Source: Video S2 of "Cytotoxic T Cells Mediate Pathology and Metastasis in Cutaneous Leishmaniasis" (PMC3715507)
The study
The authors combine skin lesions from Leishmania braziliensis patients with a mouse model to ask what CD8+ T cells do in the disease. Rag1-/- mice, which lack their own T and B cells, are infected in the ear and given CD8+ T cells from donor mice.

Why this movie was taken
It is one of three example movies of CD8+ T cells meeting infected cells. Cells were isolated from ear lesions four weeks after infection and imaged live at 37°C on a spinning disk confocal microscope. Green is eGFP in the transferred CD8+ T cells; red is mCherry in the parasites, so a cell containing red is an infected cell. The grey image shows all cells, including unlabelled ones. Single panel. The printed clock is hours:minutes:seconds, from 00:00:00 to 01:14:01, over 38 frames (about 2 min apart; the methods state acquisition every 60 s). No scale bar is visible in the frames seen.

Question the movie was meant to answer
How do a CD8+ T cell and an infected cell behave towards each other over time, and does either cell change?

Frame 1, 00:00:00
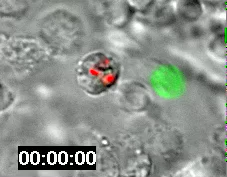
The infected cell and the CD8+ T cell start apart, so the movie opens before any visible contact between them. The infected cell, probably a macrophage or other phagocyte from the lesion, holds several mCherry-bright bodies within its outline, which are single parasites or small clusters. In mammalian hosts, Leishmania live as amastigotes inside acidic vacuoles. A CD8+ T cell can detect such a host only if parasite peptides reach MHC class I on its surface. From other work, recognition makes the T cell stop, polarise and form a synapse. It may then secrete IFN-γ, which helps macrophages kill parasites, or release perforin and granzymes, which kill the host cell without necessarily killing the parasites. Because Rag1-/- mice have no lymphocytes of their own, the transferred cells act here without CD4+ T cells or antibody.

For now the T cell is rounded, with no clear leading edge or trailing uropod, so it shows no sign of directed crawling. Its eGFP fills the cell, which suggests an intact membrane. An unlabelled cell lies between the two. The infected cell is granular and vacuolated but keeps a smooth, sharp border without obvious blebs, so it appears intact. Whether the T cell recognises its antigens cannot yet be judged.

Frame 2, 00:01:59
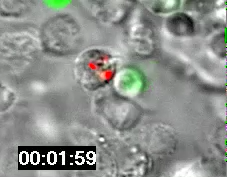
The CD8+ T cell closes the gap and now lies against, or almost against, the infected cell, on the side holding its brightest parasite cluster. It covers about its own diameter in two minutes. If it is about 8 µm wide, that is roughly 4 µm per minute, a plausible crawl, though slower than the average of more than 10 µm per minute reported for T cells in lymph nodes (PMC4865483). Its earlier rounded shape therefore did not rule out motility. The unlabelled neighbour between them also shifts, so drift or passive pushing may contribute, and one interval cannot show attraction.

The T cell remains round, without clear flattening against its target, so adhesion through integrins such as LFA-1 may only be starting, and antigen recognition is unproven. Its dimmer, uneven eGFP coincides with a change of focus and does not indicate leakage. The infected cell keeps its outline and the arrangement of its mCherry-bright parasites, showing no response yet. Two other eGFP-positive cells appear nearby, so several T cells share this area.

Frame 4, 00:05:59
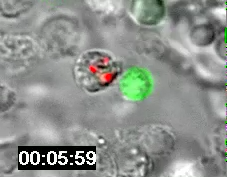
The CD8+ T cell stops travelling and stays beside the infected cell for four minutes, shifting only a fraction of its diameter. It backs off slightly and becomes broader and more angular, then rounds up again close to the parasite-rich side. This fits a T cell probing through brief adhesions, perhaps with early stop signalling from its receptor, but it has not flattened into a stable synapse. Its eGFP is bright again, which supports focus as the cause of the earlier dimming.

The infected cell shows a small granular projection on the side facing the T cell. This could be a ruffle, an early bleb or attached material, and an irregularity was already visible there. Its body and mCherry-bright parasites are otherwise unchanged, so there is no sign of killing.

The unlabelled neighbour elongates, trails a thin tail and leaves view, so its earlier shift was probably crawling rather than passive pushing. Another eGFP-positive T cell moves nearer.

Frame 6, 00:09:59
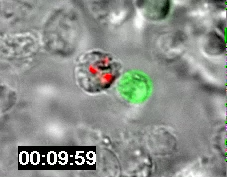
The CD8+ T cell holds its place beside the infected cell, extending contact or near-contact to about eight minutes while unlabelled neighbours shift and change shape. Such a pause fits adhesion and perhaps receptor stop signalling, though a T cell that is simply not crawling would look similar. Its border extends slightly toward the parasite-rich side, but it stays mostly round, without a broad, flat synapse. Darker areas within its eGFP probably mark organelles or changing focus; untargeted eGFP cannot show whether lytic granules have turned toward the target.

The infected cell's projection remains beside the T cell at first, then broadens and merges into a smoother outline. This makes loose debris less likely and favours a ruffle or a bleb being drawn back by cortical actomyosin, although focus may contribute. One reversible protrusion is not evidence of death: the host keeps its size and sharp border, and its mCherry-bright parasites keep their arrangement. The second eGFP-positive T cell does not join them.

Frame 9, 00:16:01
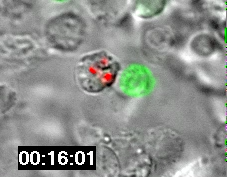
The CD8+ T cell keeps its association with the infected cell for another six minutes, taking contact or near-contact to about fourteen minutes, but it does not lock on. It stays put until about 14 minutes, then slides roughly a fifth of its diameter along the host's flank, away from the brightest parasite cluster. It remains round to slightly angular, with little flattening at the interface. This fits a loose, mobile contact in which the T cell samples the host surface. Weak adhesion or passive displacement could look the same, and a narrow contact can still signal.

The infected cell's T-cell-facing edge becomes granular and bulging again, then smoother, so the earlier smoothing was not a final retraction. Repeated membrane ruffling, typical of live phagocytes, is probable. Its size, sharp border and mCherry-bright parasites are otherwise unchanged, so no lethal hit is visible. Nearby unlabelled cells round up or spread thin margins, showing that motility persists in the preparation.

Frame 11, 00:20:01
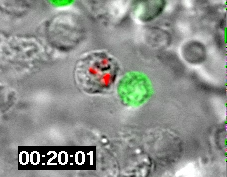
The CD8+ T cell reverses along the infected cell's flank without letting go. Over four minutes it slides back by about a fifth of its diameter, a little faster in the last two minutes, and ends slightly beyond where it stood at 14 minutes, farther from the smallest parasite body. Contact or near-contact now totals about eighteen minutes. A slide that follows the host's curve and then turns back suggests weak, renewable adhesions and speaks against steady drift in the medium, though local jostling remains possible. The T cell stays round, with no flattened synapse. Its eGFP looks more mottled, probably from organelles excluding the protein or a new focal plane, and its brightness argues against leakage.

The infected cell becomes rounder, and a pale, smooth margin fills the previously notched, granular edge near the T cell. This could be ruffles settling as cortical tension evens out, or early, mild swelling, but its diameter barely changes and focus may contribute. The brightest parasite cluster turns from rounded to wedge-shaped, probably as amastigotes shift or tilt within their vacuoles. The mCherry bodies stay confined and bright, so no host lysis is visible.

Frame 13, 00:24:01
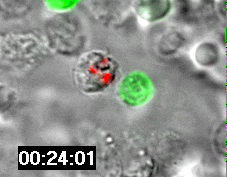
The CD8+ T cell stops sliding and parks beside the infected cell, bringing contact or near-contact to about 22 minutes. It shifts by only a few percent of its diameter, while a small unlabelled cell nearby moves and elongates. The T cell becomes rounder and smoother and, if anything, sits slightly farther from the host, so the pause does not look like a tightening synapse. A thin tether or weak integrin adhesion could hold it, but a resting, non-crawling cell would look the same. Ring-like darker zones in its eGFP probably outline the nucleus and organelles in a new focal plane; they do not show polarity.

The infected cell loses some of its recent roundness: its lower flank near the T cell flattens, and a small projection appears on its upper edge. This weakens the earlier suggestion of swelling and fits continued ruffling by a living phagocyte. Its mCherry-bright parasites keep their places, with no sign of lysis. An unlabelled neighbour settles closer to its opposite side.

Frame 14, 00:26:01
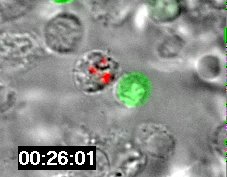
The CD8+ T cell renews its close association with the infected cell, moving back toward it by about a twentieth of its diameter, so contact or near-contact now totals about 24 minutes. The slight separation at 24 minutes was therefore not the start of detachment. A pale margin with little eGFP lines its host-facing side and nearly bridges the gap. This could be a thin lamellipodium probing the target, although a halo or slight movement between the two exposures would look similar. Its eGFP concentrates in a central patch rather than at the interface, probably reflecting nuclear position or focal plane, so it does not show a synapse.

The infected cell keeps its size, but its border becomes more scalloped and less continuous, especially on the side away from the T cell. Ruffling or focus explains this better than a local hit, and its mCherry-bright parasites stay in place. An unlabelled neighbour looks rounder and sharper, which fits rounding up or a focus change.

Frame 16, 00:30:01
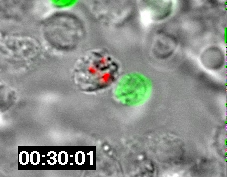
The CD8+ T cell keeps its association with the infected cell, with contact or near-contact now totalling about 28 minutes, and broadens slightly toward the host's lower flank. The pale margin on its host-facing side persists at 28 minutes, then eGFP reaches that edge by 30 minutes while its centre barely moves. This favours a small, cytoplasm-filled protrusion over a halo alone, though a new focal plane could contribute. Its eGFP becomes more even, so the earlier central patch was not lasting polarity. The interface remains narrow, without a broad synapse.

The infected cell shows no response that builds with contact time: its size holds, its lower border looks straighter and more continuous, and its mCherry-bright parasites stay in place. The largest cluster changes from wedge-shaped to more compact, fitting reversible tilting of amastigotes rather than damage. Nearby, an unlabelled cell looks pinched at 28 minutes, then rounder, probably from shape change during crawling; focus may contribute.

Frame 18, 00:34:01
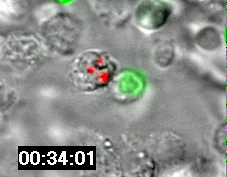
The CD8+ T cell reverses again along the infected cell's flank, moving roughly a fifth of its diameter toward the smallest parasite body, the same way it went between 14 and 16 minutes. Most of this happens by 32 minutes, then it stays close while the host itself shifts slightly, so contact or near-contact reaches about 32 minutes. Repeated reversal without leaving fits loose, renewable adhesions rather than one-way drift, but a flat synapse still does not form.

A broad crescent with little eGFP opens on the T cell's lower, host-facing side, while its outline there remains visible and eGFP spills past the opposite edge. This resembles the dim, pale-rimmed look it had on arrival at 2 minutes, so part of the cell has probably tilted out of the focal plane; a real protrusion is less likely. The ring-like eGFP pattern probably reflects organelles or focus.

The infected cell keeps its size and its mCherry-bright parasites in place. A small irregularity on its far side fits continued ruffling, not a localised lethal hit. Another, dim eGFP-positive cell comes further into view without joining them.

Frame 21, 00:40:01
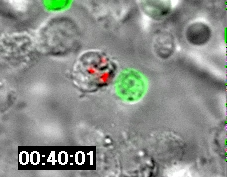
The CD8+ T cell stays pressed against, or almost against, the infected cell's parasite-rich side, bringing contact or near-contact to about 38 minutes. The low-eGFP crescent persists at 36 minutes, then is gone by 38 minutes, when eGFP fills a nearly circular outline whose centre has hardly moved. This favours a change of focal plane over a retracting protrusion. Small eGFP-poor spots, probably vesicles or other organelles, are scattered rather than gathered at the interface, and the T cell remains round without a broad synapse.

The infected cell's far side changes from scalloped to a smoother, rounder rim by 38 to 40 minutes, while a fine projection on its lower edge, visible from 36 minutes, remains. Settling ruffles, perhaps with a retraction fibre, could explain this. Early swelling is possible, but its diameter holds. Its smallest mCherry-bright body becomes fainter and shifts slightly at the end, fitting amastigote tilt or focus; the others remain confined, so killing is not evident. Another bright eGFP-positive T cell comes further into view without joining them.

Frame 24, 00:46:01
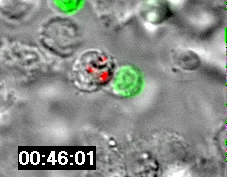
The CD8+ T cell tightens its association with the infected cell. It creeps about a tenth of its diameter along and into the parasite-rich flank, bringing contact or near-contact to about 44 minutes. It now sits roughly a sixth of its diameter closer to the brightest parasites than it did around 24 minutes, its closest approach so far. An angular corner appears on its host-facing side by 44 minutes, and by 46 minutes a pale, eGFP-poor margin bridges the lower part of the gap. This fits renewed adhesion with a thin protrusion, but similar pale margins came and went earlier with focus, so a stable synapse or granule release remains unproven.

The infected cell still shows no lethal response: its size holds, and the fine lower projection shrinks back, probably a retracting membrane fibre. Its smallest mCherry-bright body brightens again by 42 minutes, so its earlier fading reflected tilt or focus rather than parasite loss.

A small unlabelled neighbour crawls away by about three-quarters of a T-cell diameter, with a granular rear trailing behind it. The T cell's slower creep therefore probably reflects local adhesion rather than uniform drift.

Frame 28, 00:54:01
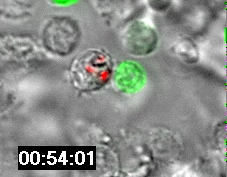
The CD8+ T cell keeps the closer position it took up by 46 minutes, so that tightening lasts, but it still does not form a broad synapse. It stays put until about 50 minutes, with the pale margin still bridging the lower gap. It then slides roughly a seventh of its diameter along the parasite-rich flank, toward the smallest parasite body, as the margin disappears, without moving away from the host. Contact or near-contact now totals about 52 minutes, and this stop-and-slide behaviour fits brief, renewable adhesions within a firmer overall hold.

The infected cell keeps its size and its mCherry-bright parasites in place. Their total signal has fallen by about a third since the start, gradually and without a step, which bleaching or slow loss of focus could explain as well as any change in the parasites. A small pale bulge persists on the side away from the T cell, and the fine lower projection is prominent again, so its shrinkage was not lasting. Ruffling is likelier than death, though a small bleb is possible.

The dim eGFP-positive cell approaches, covering about two-thirds of its diameter in the last two minutes, and now lies near the T cell. It is sharply outlined yet still dim, so focus alone does not explain its weak signal; low eGFP, earlier leakage or autofluorescence could.

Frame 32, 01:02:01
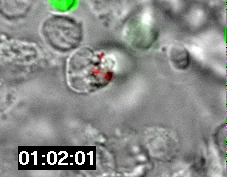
The infected cell changes abruptly, the first lasting response in the movie. It looks steady until 60 minutes, but by 62 minutes the side away from the T cell has become a smooth, thin-walled, pale bulge. The cell is slightly larger, and its granular contents and parasites are crowded toward the T-cell side. A failing cortex with water entry would do this, and perforin pores are a plausible cause, but neither they nor granule release is visible. Its outline is still continuous, so open membrane rupture is not shown. Spontaneous death or light damage remains possible. The mCherry-bright bodies persist, though the largest loses about half its signal, so parasite death is not shown.

The CD8+ T cell stays beside its target to about 58 minutes of contact or near-contact, becoming angular and modestly flatter toward it. Within the same two minutes its eGFP vanishes while another T cell stays bright, and a blurred, eGFP-negative dome of similar size lies where it was, now overlapping the host's edge. It has most probably climbed out of the focal plane: in another video of lesion cells from this study, a T cell loses its eGFP in the same way as it climbs over its host, then regains it a minute later. Rupture of the T cell cannot yet be excluded.

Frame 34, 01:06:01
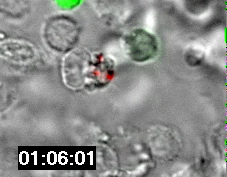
The infected cell does not recover. Its pale bulge persists for another four minutes and pushes farther out by 64 minutes, leaving the cell about a tenth longer. A notch and a sharper boundary now divide it from a compact, dark body holding the granules and parasites. Such a persistent, fluid-looking blister fits failing cortical control in a dying cell rather than ruffling; oncotic (swelling) death and a large bleb in another death programme would look alike. The blister keeps a continuous rim, so whether the membrane is open to the medium needs a permeability dye. The mCherry-bright bodies stay in the compact part. The largest regains most of its signal by 64 minutes, so its dimming was not parasite loss, but the body nearest the blister falls to less than half its level at 60 minutes. Tilt or a deeper position could explain this, as could parasite damage.

The CD8+ T cell's eGFP has not returned. The blurred dome moves by roughly half its width to overlie the host's upper, parasite-bearing edge at 64 minutes, then lies between the host and the dim eGFP-positive cell, which has moved closer. This travel and its T-cell-like size support the reading that the T cell is crossing over its target above or below the confocal plane, where its eGFP would be rejected. Another cell remains possible. A lethal hit is plausible but not shown.

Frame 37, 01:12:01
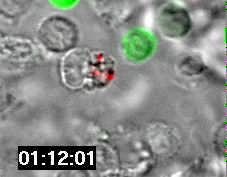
The CD8+ T cell very probably survives and has let go of its target. By 68 minutes a bright, round eGFP-positive cell appears where the dim cell lay, the blurred dome is gone, and a dim cell now sits about one diameter farther out. The simplest reading is that the dome was the T cell, now back in the confocal plane and past the host. Its identity is inferred, because another T cell could have arrived. It then holds still, about a third of a diameter or more from the host. Elsewhere, CD8+ T cells that lack perforin stay with their targets for longer than usual (PMC10175623), so release after the host's collapse fits a completed kill.

The infected cell's blister, notch and compact granular part barely change over six minutes. Its earlier ruffling has stopped, which strengthens the case for death, though permeability remains untested. Its mCherry-bright parasites keep their places, and their signal does not fall further over this interval, so host damage has not visibly destroyed them. Prolonged contact, host collapse and separation fit cytotoxic killing, but do not prove it.

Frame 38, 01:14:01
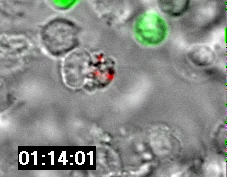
The CD8+ T cell moves clear of the infected cell, travelling about half its diameter in two minutes and widening the gap to nearly one T-cell diameter. It stays round, with no leading edge or uropod. The dim eGFP-positive cell and a small unlabelled neighbour shift in broadly the same direction, so local flow or jostling may carry it, as well as any crawling. The host stays put, so nothing firmly tethers the two. The T cell's bright, retained eGFP indicates that it outlasts the encounter intact, if it is the original cell.

The infected cell remains collapsed: its blister, notch and compact granular part have held for about ten minutes, which fits death, although its rim is still continuous and it has not burst. The unlabelled cell beside the blister only becomes more angular, so damage is not general, although this host could be unusually fragile. Its mCherry-bright parasites remain in place; the body nearest the blister stays at less than half its pre-collapse signal, while the largest keeps most of its own. Their signal does not prove viability, but host collapse has not visibly dispersed them. Contact-dependent cytotoxicity is the likeliest explanation, yet one encounter without a perforin-deficient comparison or death dye cannot establish it.

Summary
Leishmania amastigotes live inside phagocytes, where a CD8+ T cell can detect them only through peptides on host MHC class I. It can then secrete cytokines or kill the host with perforin and granzymes. Here the T cell starts apart from the infected cell, reaches it by about 2 min and stays in contact or near-contact until about 60 min. It remains mostly round and slides to and fro along the parasite-rich flank, one way by 16 min, back by 20 min, and the first way again by 34 and 54 min. It settles about a sixth of its diameter closer by 44 to 46 min and holds that position, without forming an obvious broad synapse. The host ruffles but keeps its size and parasites until 60 min. Between 60 and 62 min it abruptly forms a smooth, pale blister on the side away from the T cell, while its granules and parasites crowd into a compact part. This shape persists to 74 min, fitting a dying cell, although its rim stays continuous. The T cell's eGFP disappears at the same time, while a blurred dome of its size moves over the host, probably the T cell crossing out of the focal plane. A bright T cell, probably the same one, reappears by 68 min and has moved clear by 74 min.

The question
The movie answers partly. The behaviour is clear: approach (0 to 2 min), about 58 min of mobile association (reversals at 16 to 20 and 30 to 34 min, tightening by 46 min), host collapse (60 to 62 min) and separation (68 to 74 min). The infected cell changes drastically and does not recover. The T cell changes little in form and probably survives, although its identity is uncertain after its signal is lost. Cytotoxic killing is the likeliest explanation, because collapse follows prolonged contact and an unlabelled neighbour next to the blister stays intact. In a companion video an infected host stays intact through three hours of imaging and repeated T-cell contact, so neither imaging nor touch alone is enough to kill every host. The movie does not show antigen recognition, granule release or membrane permeability, and one encounter cannot exclude spontaneous death or light damage.

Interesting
1. The mCherry-labelled parasites stay in the compact host remnant for 12 min after collapse. Their total signal had already fallen by about two-fifths before collapse, gradually, as bleaching or focus loss could cause; afterwards the largest body recovers most of its signal but the one nearest the blister stays below half. Host killing may spare at least some parasites and let them infect other phagocytes. In this mouse model perforin-competent CD8+ T cells drive pathology (PMC5325592). Persistence is clear, but viability is unknown. Sort the remnants, culture the parasites, and add fresh macrophages.

2. The host collapses within about 2 min after nearly an hour of contact, some 15 min after the association tightens. Weak antigen signalling, slow accumulation of damage or a late lethal hit could explain the delay. In tumour targets, sublethal perforin damage decays with a half-life of about an hour and can add up to death (PMC8410835). I am confident of the timing, but not of the cause. Image calcium and lytic granules, comparing perforin-deficient or antigen-irrelevant T cells and matched hosts without T cells.

3. The blister forms opposite the T cell and looks swollen, not fragmented as in classical apoptosis. In a companion video captioned as killing, another infected host develops a similar smooth, pale region minutes before its outline fails, so this may be a stage before lysis that had not finished by 74 min. It could reflect perforin-driven necrosis, gasdermin pores or a locally weak cortex. I am fairly sure of the shape but not of the pathway. Use a permeability dye and caspase reporter, with gasdermin-deficient hosts.

